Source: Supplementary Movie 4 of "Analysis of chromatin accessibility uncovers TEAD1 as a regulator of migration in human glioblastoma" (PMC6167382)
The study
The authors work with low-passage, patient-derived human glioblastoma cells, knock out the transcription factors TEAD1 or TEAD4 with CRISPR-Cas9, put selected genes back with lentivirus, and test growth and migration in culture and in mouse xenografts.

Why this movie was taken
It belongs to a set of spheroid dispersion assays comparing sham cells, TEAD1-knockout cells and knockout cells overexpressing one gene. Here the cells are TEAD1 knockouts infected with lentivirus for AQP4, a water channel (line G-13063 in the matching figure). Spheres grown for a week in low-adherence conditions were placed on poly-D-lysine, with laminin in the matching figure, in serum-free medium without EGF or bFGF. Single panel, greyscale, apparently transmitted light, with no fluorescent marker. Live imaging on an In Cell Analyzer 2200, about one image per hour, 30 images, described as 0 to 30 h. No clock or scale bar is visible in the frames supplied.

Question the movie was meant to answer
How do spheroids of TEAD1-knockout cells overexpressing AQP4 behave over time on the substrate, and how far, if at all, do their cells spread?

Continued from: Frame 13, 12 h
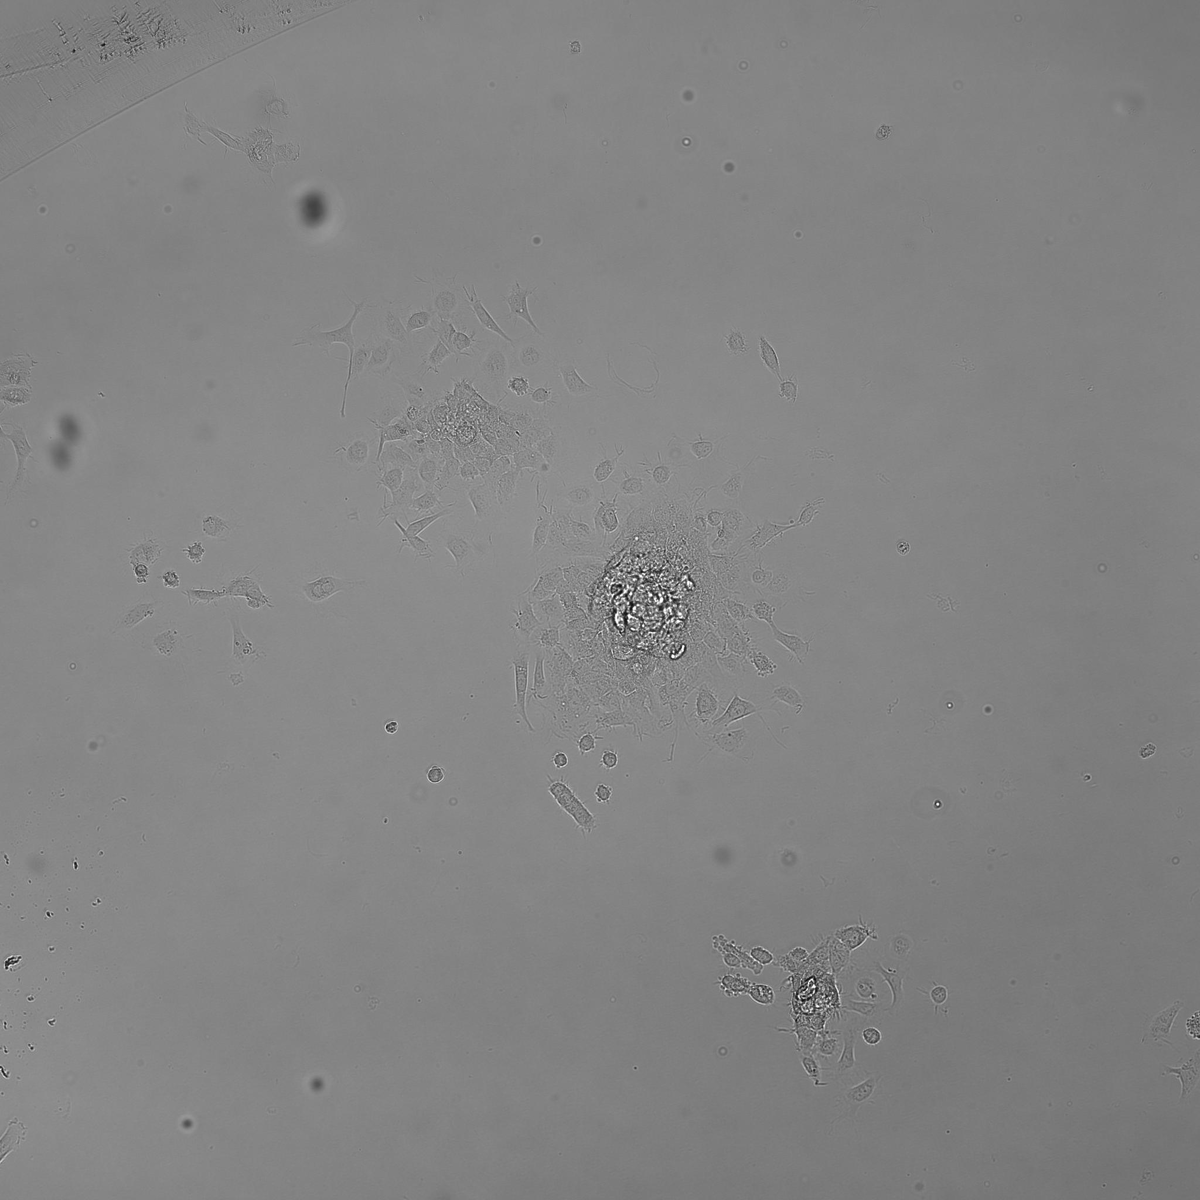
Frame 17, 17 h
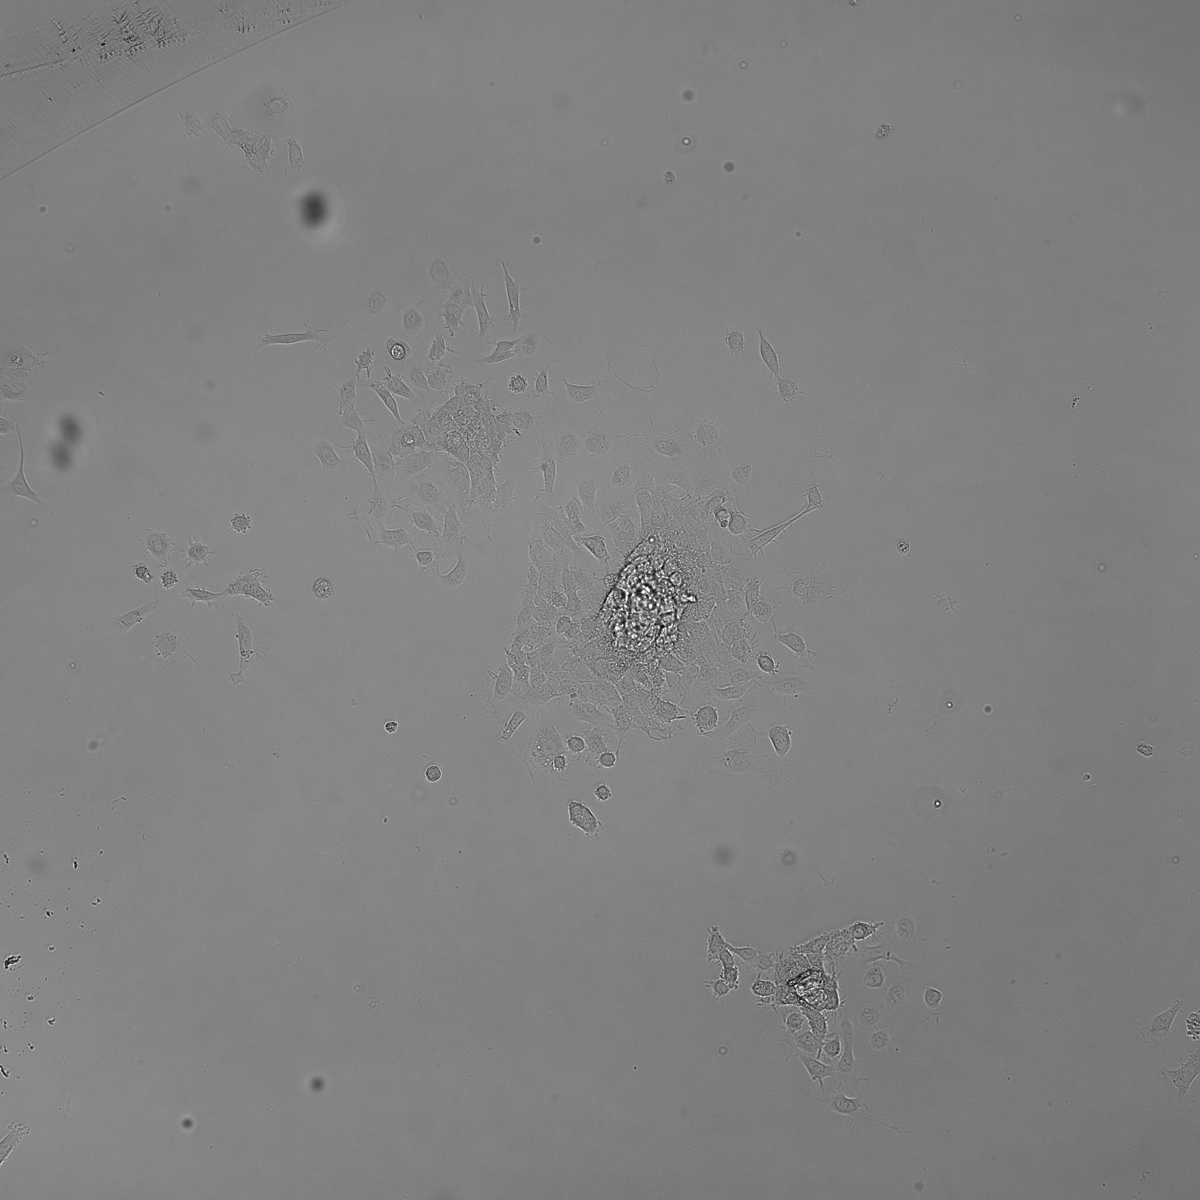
The cells remain highly motile, but much of their effort now goes into reversible shape change, so the colony fronts gain only modest ground. Beside the largest sphere, one cell sends out long processes, appears to reach outward as a spindle by 16 h, then shortens and lies closer in an hour later. A cell beyond the smallest sphere rounds and elongates repeatedly with little net travel. Probably protrusion alternates with actomyosin contraction without a stable front-rear axis.

Not all rounding is failed motility. The smooth ball beside the smallest sphere at 12 h is an elongated, still smooth body at 13 h and two flat, neighbouring cells by 14 h, which stay separate afterwards. That fits another division among the dispersed cells.

The largest core has narrowed slightly while its apron reaches the rounded cells below, consistent with upper cells feeding the base. The mid-sized remnant is flatter, and its cells now mingle with its neighbour's in the former gap.

In the smallest sphere, the contracted groups re-extend and join into strands touching the colony, so their break was temporary. Cohesion can evidently be rebuilt, which limits spread there; whether AQP4 affects this balance is not shown.

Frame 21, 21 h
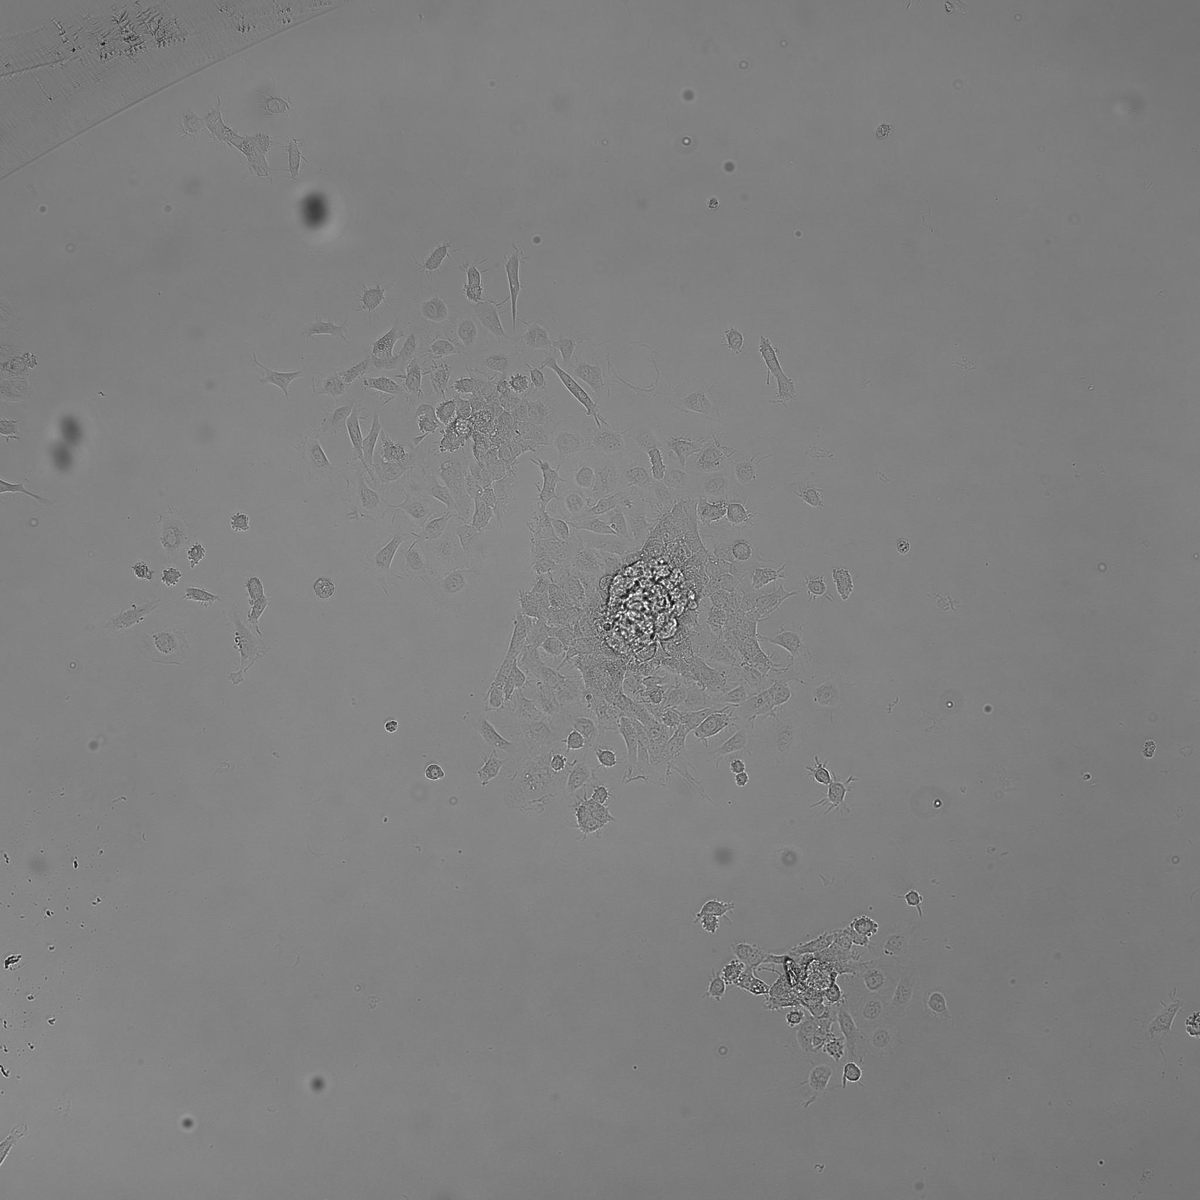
Divisions among the dispersed cells now become frequent. Beyond the largest sphere, one cell stretches into a long bipolar spindle at 18 h, rounds up by 19 h, becomes a compact, lobed body at 20 h and is two linked, spiky cells at 21 h, which fits mitotic rounding, cytokinesis and respreading. At the mid-sized colony's outer edge, a spindle is replaced at 18 h by a small, smooth doublet that has become two separate cells by 20 h. Beside the smallest colony, another cell rounds at 20 h and remains a ball at 21 h, and a neighbour of the first cell becomes a small, tight doublet by 21 h. Proliferation therefore probably adds cells at all three colonies, besides those arriving from the cores.

The smallest colony's cohesion stays unstable. Its rejoined strand splits by 18 h; one bleb-edged group remains apart through 21 h, while the lower cells link back to the colony.

The mid-sized remnant breaks up further as cells spread outward, and a conspicuous round cell stands on it at 20 h. The largest core remains thick above its apron. One flank of that apron has drawn into a long, straight margin that hardly advances while the lower side fans out, probably because cells there pull together as a taut edge.

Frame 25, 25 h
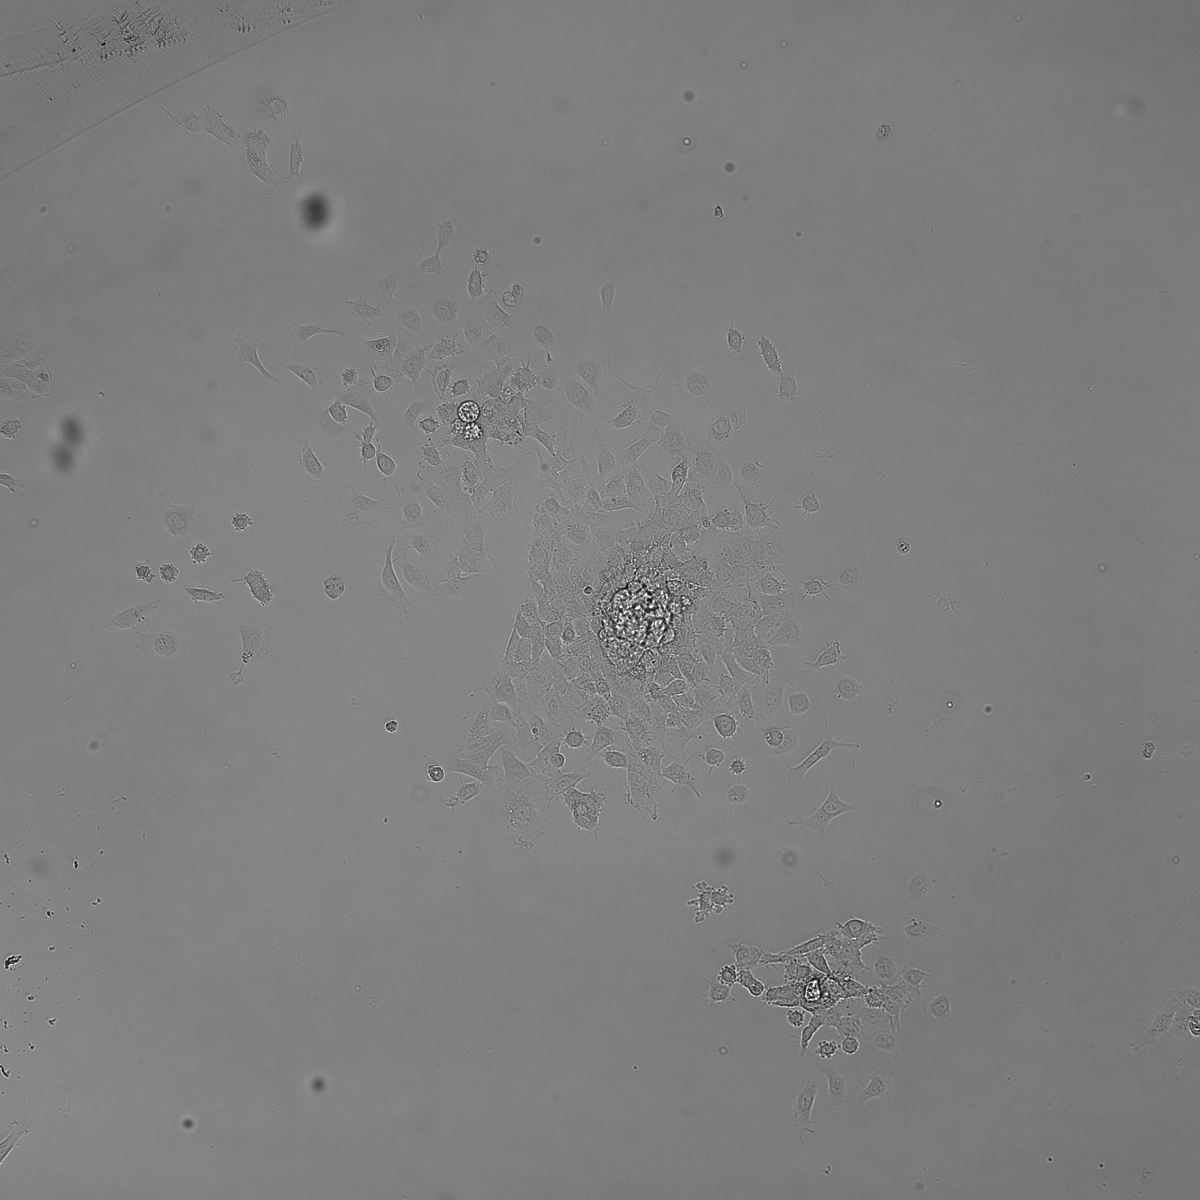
The dispersing cells are now completing probable divisions while the sphere remnants keep flattening. Beyond the largest sphere, the two linked, spiky cells separate by 22 h and are elongated, independent cells from 23 h, still neighbours at 25 h. Beside the smallest colony, the rounded cell becomes a doublet at 22 h and two spread cells by 23 h. Both cases suggest daughters can regain adhesion within an hour or two. The tight doublet separates more slowly: by 25 h one cell is flatter while its partner stays round and spiky.

In the smallest colony, the thick core shrinks markedly by 25 h as elongated cells radiate from it, so cohesion now yields a stretched network plus single cells below. The detached group beside it flattens at 22 h, then contracts with bleb-like bulges and partly re-spreads, favouring actomyosin-driven blebbing over simple death.

On the mid-sized remnant, round and granular bodies cluster from 22 h. One of the round cells shows a clear crescent beside its granular contents at 23 h and stands out sharply at 24 and 25 h, slightly larger each time; no daughters appear, so swelling of a damaged cell is more likely than mitosis. The largest core loosens at its edge but persists.

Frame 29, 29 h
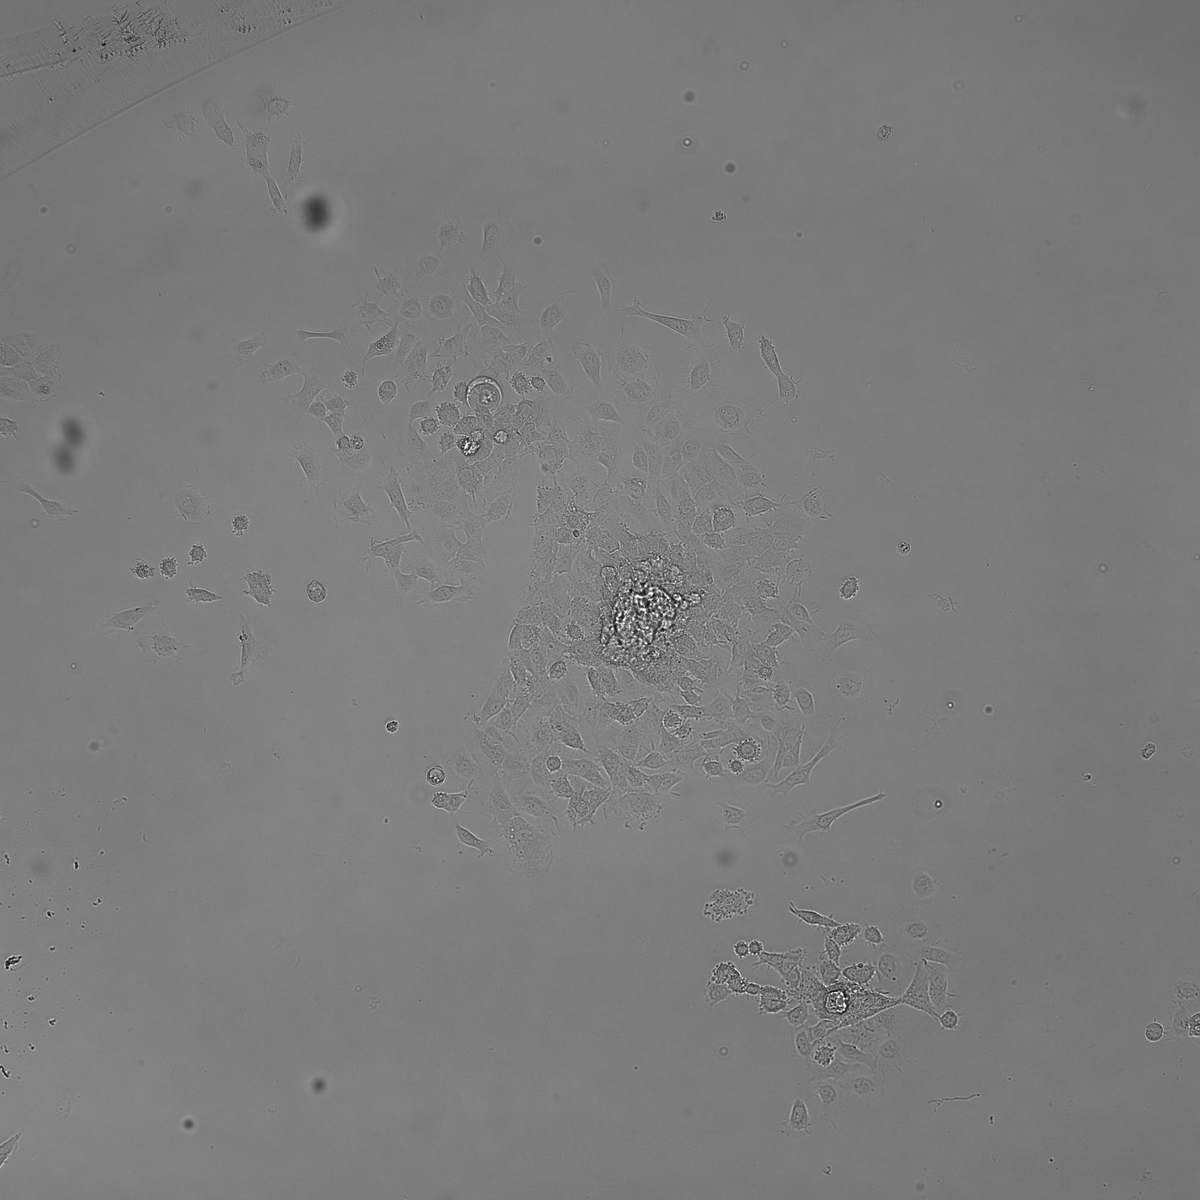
By the end, these TEAD1-knockout, AQP4-infected cells have dispersed broadly but not completely. The mid-sized remnant is almost a flat field merged with its neighbour's cells, while the largest sphere keeps a thick core inside an apron reaching roughly two core widths below it. Its fronts gain little in these four hours, least of all along its straight flank. The two outlying cells, the probable daughters of the 19 to 21 h division, go from branched shapes to spindles by 26 h and stay elongated, yet barely travel, so polarity alone does not ensure migration.

On the mid-sized remnant, the round cell keeps enlarging into a clear, ring-like body with its granular contents pushed together and no daughters, favouring fluid-filled swelling, perhaps in a dying cell, over mitosis. It is not unique: an isolated cell that has stayed round also gains a clear, vacuole-like interior from 26 h. Linking this to AQP4 would be a guess.

In the smallest colony, a cable extends and reshapes, and a tight, spiky doublet stands at 29 h where a spiky round cell lay, perhaps a division. The detached group contracts, then re-spreads, supporting reversible contractility. AQP4's contribution still requires the knockout and sham controls.

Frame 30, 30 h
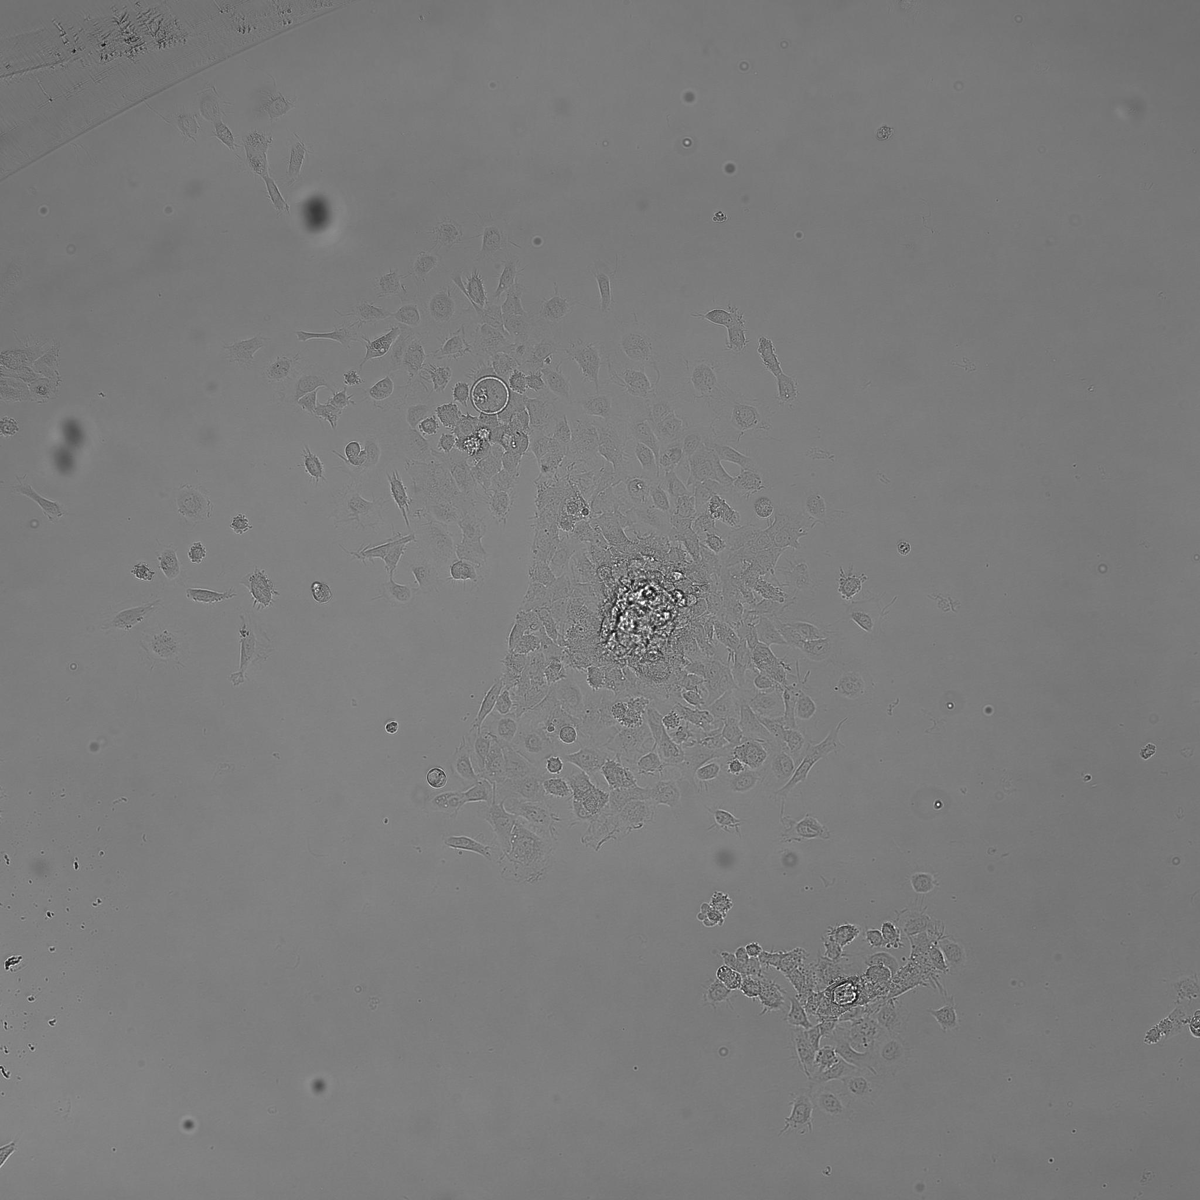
Individual cells are still remodelling much faster than the colony expands, so this last hour redistributes cells with little gain in overall spread. One of the two daughter spindles beyond the largest sphere apparently retracts into a short, spiky cell near its former rear, while its sister stays elongated. Between the upper colonies' edge and the isolated trio, another long spindle pulls in its trailing end and lies short and dark against a neighbour ahead of it, so for this cell the same contraction does produce forward travel. Polarity is therefore temporary, and whether contraction moves a cell or collapses it probably depends on which end lets go of the substrate first.

The smallest colony draws in its stretched cable, whose round end cell is left behind as a separate, spread cell, while its detached group contracts from a blebbing patch into lobed, clustered bodies. The ring-like body on the mid-sized remnant clears further, with granular material pushed to one side, strengthening the swelling interpretation.

The largest core persists above its apron. These TEAD1-knockout, AQP4-infected cells therefore disperse readily but incompletely by 30 h; attributing that spread to AQP4 requires the matched controls.

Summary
Dispersal here reflects a contest between adhesion among cells and actin-driven traction on the coating. At 0 h the TEAD1-knockout, AQP4-infected cells are compact spheres. By 1 h exposed cells have flattened and extended fine processes, and by 4 h the outermost have begun leaving. The two smaller spheres thin early, while the largest feeds an apron from its base, probably because its upper cells reach the substrate late. By 12 h spread is largely radial, with many single cells at the edges, and the two upper colonies are close to meeting; by 17 h their cells mingle.

Later, growth of the covered area slows but does not stop, and shape changes become more conspicuous than expansion. Cells lengthen, contract, bleb and re-extend, and the smallest colony breaks and rebuilds its links, which fits actomyosin tension acting on reversible adhesions. Probable divisions at 5 to 7, 12 to 14, 18 to 20, 20 to 22 and 19 to 23 h show that proliferation adds cells from early on. By 30 h the mid-sized sphere is mostly a scattered, flat population, but the largest core persists.

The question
The movie answers the descriptive question clearly: these cells attach, spread and disperse. The 4, 12, 25 and 30 h frames show it. By 30 h the largest sphere's lower front lies roughly two and a half to three original sphere diameters from the sphere's starting centre, or a little over two from the present core, which has itself shifted that way. The mid-sized sphere's farthest clear cells lie about two and a half to three of its smaller diameters away. These are rough values: there is no scale bar, colonies merge, and the lower apron has absorbed a nearby cluster.

The companion movies give a comparison. In the knockout movie a sphere of similar size puts out a skirt within hours, stalls by about 12 h and later draws part of it back; nearly all cells stay in contact and the thick core remains. The sham sphere flattens completely and scatters as single cells. By about 10 h the covered area has grown roughly 1.4-fold in the knockout pair, 4-fold around the largest sphere here and nearly 7-fold in the sham. This agrees with the authors' description of a partial rescue. It is one field per condition, with unequal sphere sizes and starting areas inflated by the spheres' halos; AQP4 expression is not shown, and a knockout with a control virus would be needed to credit AQP4 itself. The substrate's contribution is also untested.

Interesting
First, colony cells travel outward, but unevenly: the largest core slides about a third of its width toward its broad lower apron, one flank forms a straight margin that hardly advances after about 18 h, and the isolated trio beyond the upper colonies barely moves between 4 and 30 h. Crowding or contact inhibition may supply direction, and a taut cell edge or uneven coating may block it. Fairly sure of the pattern, less of the cause; track single cells plated at graded densities and image actin at the straight margin.

Second, many cells alternate between flat, elongated and rounded, spiky or blebbing forms, suggesting reversible contraction with lingering retraction fibres. Some rounding is instead mitotic, and smooth balls that become doublets can be told from spiky ones in several cases. Fairly sure of the reversals; hourly images cannot exclude mitosis or damage in each case. Image every few minutes with actin and chromatin reporters, with and without myosin II inhibition or higher laminin.

Third, a round cell on the mid-sized remnant shows a clear crescent by 23 h and widens about 1.7-fold between 24 and 30 h into a clear ring, and an isolated round cell gains a clear interior from 26 h. These may be swelling, dying cells or fluid-filled vacuoles; AQP4-driven water entry is speculative. Sure of the enlargement, unsure of its nature. Add membrane and viability dyes, and compare its frequency across knockout, wild-type AQP4 and pore-dead AQP4 cells under osmotic challenge.

